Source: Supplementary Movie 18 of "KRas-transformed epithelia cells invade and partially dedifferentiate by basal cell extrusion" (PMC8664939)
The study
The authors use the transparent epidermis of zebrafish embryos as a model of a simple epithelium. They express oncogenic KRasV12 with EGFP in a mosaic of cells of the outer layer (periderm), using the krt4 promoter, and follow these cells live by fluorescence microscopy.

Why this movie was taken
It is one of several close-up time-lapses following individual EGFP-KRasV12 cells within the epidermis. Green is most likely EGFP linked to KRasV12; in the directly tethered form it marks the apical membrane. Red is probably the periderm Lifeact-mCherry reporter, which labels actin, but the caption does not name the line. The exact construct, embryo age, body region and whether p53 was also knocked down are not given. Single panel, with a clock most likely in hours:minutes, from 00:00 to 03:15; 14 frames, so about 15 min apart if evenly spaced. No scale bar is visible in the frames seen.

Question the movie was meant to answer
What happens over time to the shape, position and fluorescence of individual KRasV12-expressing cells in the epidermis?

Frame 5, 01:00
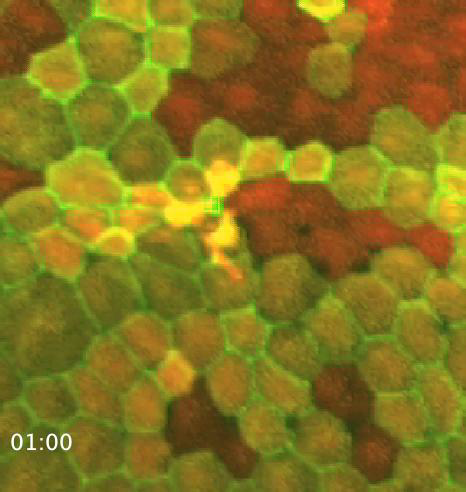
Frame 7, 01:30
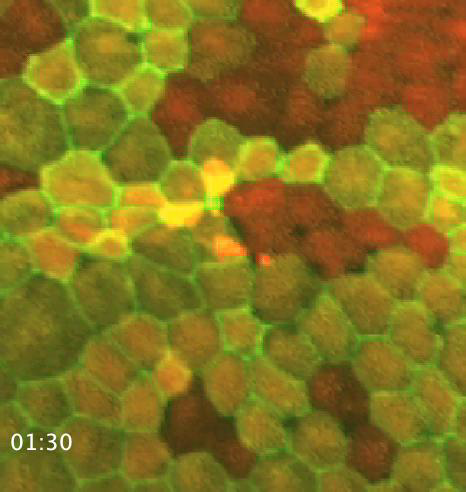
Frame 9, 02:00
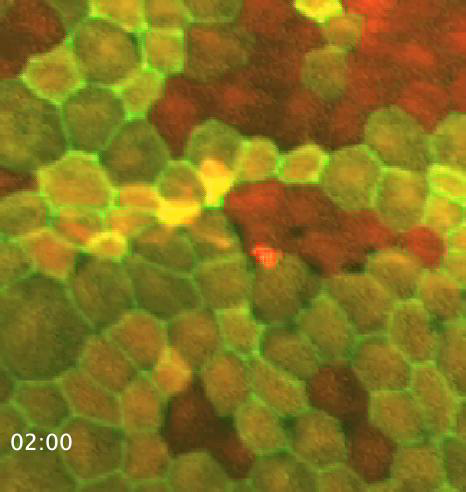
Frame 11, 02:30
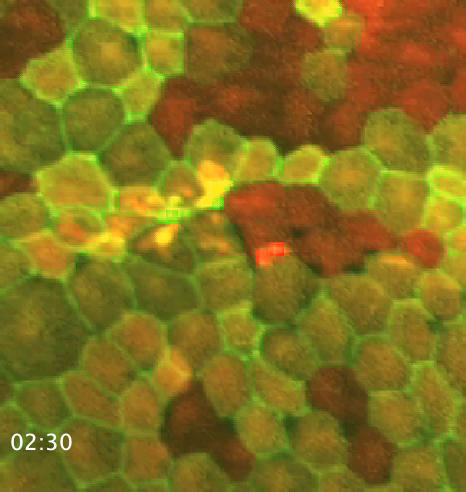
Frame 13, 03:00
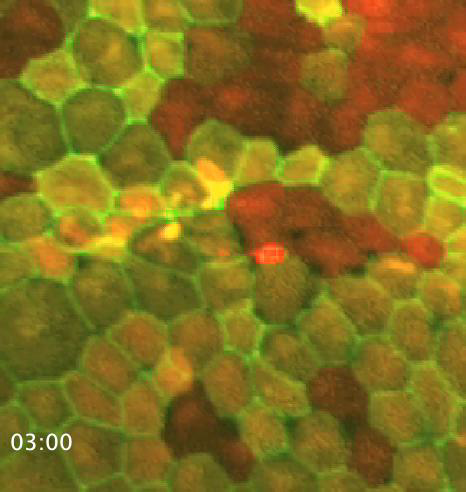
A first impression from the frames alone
The EGFP-poor tail leads and the rest of the material follows it to a tissue border, where it stops. Seen: the EGFP-poor tail at 01:00 becomes a separate speck by 01:15; a speck is at the edge of the EGFP-negative patch at 01:30; by 01:45 a larger clump is there and the original body is reduced to a faint streak. The clump then stays for 90 minutes while changing shape (two-lobed at 02:30, one mass at 03:00). Inference: this order is unlike simple drift. It could be an extruded cell moving with an actin-rich front, or a phagocyte gathering pieces and pausing at a border. Passive drift or flow of debris outside the sheet would be the dull explanation.

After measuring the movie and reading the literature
Dislodged cell turns red, then moves and parks
In one event, material from a skin cell carrying a cancer gene left its place in a fish embryo, lost most of its green tag within 15 minutes while keeping its red one, then shifted less than a cell width to the edge of an unmodified patch and stayed there for 90 minutes; the pictures cannot tell a living cell from remains swallowed by another cell.

First, what could not be tested: whether the red body is a living cell or a swallowed remnant. The movie has no depth, nucleus, death marker or phagocyte label, and one frame per 15 minutes.

What is seen is one event. Between 00:45 and 01:00 a bright EGFP-KRasV12 cell leaves its row. A green point stays at its junction while a yellow body with a red tail lies across the dim cell below. A speck separates at 01:15, a small speck is at the edge of the EGFP-negative patch at 01:30, and the bulk is there from 01:45. Red excess falls from 68 to 9 thousand units in the body box as it rises from 21 to 76 at the border, with controls within 5. The clump then stays within about 7 by 6 pixels for 90 minutes. Coarse shape changes are real; fine ones are confounded by compression.

The leading tail is not established. The two specks are 35 pixels apart, in a new direction, with half the red, and the pattern appears in 0 of 1 comparable movie. The red is cytoplasmic NTR-mCherry, so it says nothing about an actin-rich front. A border that stops cells rests on one clump.

The useful addition is timing. The displaced body kept EGFP at 01:00 and 01:15, then lost about 85% of its green excess with about 12% of its red, before the bulk shift. The apical point did not brighten. In Movie 17, two displaced pieces also lost green while keeping most of their red, though one box may include the apical point. Together that is 3 of 4 pieces. The fourth kept its green for an hour, and the raw ratio drop in the first body is modest.

The authors state that the cell loses green before migrating as a red cell and explain it by apical severing. Acid quenching after uptake, which they show for a dying fragment, fits the timing slightly better, about 45% against 38%. Shed green blebs would also fit. Reviewers raised the remnant question. Uptake of dying epidermal cells and of Ras-transformed cells is established in zebrafish skin.

So this is an ordinary event with an open cause, and a modest caution about reading these two movies as migration. Z-stacks every one to two minutes with nuclear and mpeg1 reporters and a pH-stable green tag would decide it.

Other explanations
1. Authors' reading, about 38%, also untested here: an intact basally extruded cell sheds apical EGFP-dt-KRasV12 membrane and blebs, then migrates as a red cell. For: green point left at the site, red conserved, changing outline, pinching in Movie 16 and basal extrusion in Fig. 1d; green blebs lost separately from the red cell could produce the same drop. Against: green drops in displaced material without a gain at the apical point; one jump of about 40 px, less than a cell width, then 90 min of rest.
2. Passive debris or flow above the skin, about 10%. For: irregular pieces. Against: 90 min fixed in place and EGFP loss with red kept.
3. Speck and clump unrelated to the body, about 5%. Against: body red falls 68k to 9k as border red rises 21k to 76k.
4. Actin-rich leading front (a variant of rival 1): under 10%. The red is NTR-mCherry, cytoplasmic, not Lifeact.
5. A border that specifically stops it: n = 1 clump. Not testable; in Movie 17 the clear long-lived piece is parked inside the patch, not at its edge.

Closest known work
Nearest: PMC8664939 (source, opened). Same movie; reports green loss then a red body and, for a dying cell in Movie 7, engulfment with rapid green loss. Left as new: the measured order in Movie 18 (displaced, then green loss, then bulk shift, then rest), n = 1 event.
PMC6400930 (passages read): zebrafish epidermis, NTR-mCherry; neighbours engulf apoptotic bodies, macrophages take corpses averaging 8.6 um. Differs: induced basal-cell death, no KRas.
PMC11578469 (passages read): same system; neighbours clear vesicles and corpses, macrophage share small. Differs: same as above.
PMC3001901 (passages read): HRasG12V cells in zebrafish larval skin engulfed whole by macrophages, in fragments by neutrophils. Differs: other cell types, leukocytes labelled.
PMC4221567 (abstract only): HRasV12 epidermis with leukocyte infiltration.
Seven searches found no EGFP-poor tail leading to a mosaic border.

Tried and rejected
Drift (corrected; under 1 px near the clump in frames 8-14), repeated frames (none) and bleaching (control green falls at most 10k over the movie against 46k in one interval) rejected as causes. Lifeact reading of red rejected. Linking the 01:15 and 01:30 specks failed. A red body in Movie 17 seemed to hop across frames 7-10 toward another red spot; identity and merging could not be shown, so it is not used as evidence. Border preference dropped for lack of cases. Movie 10 shows one largely stationary green cell and no extrusion, so it does not exclude uptake here.

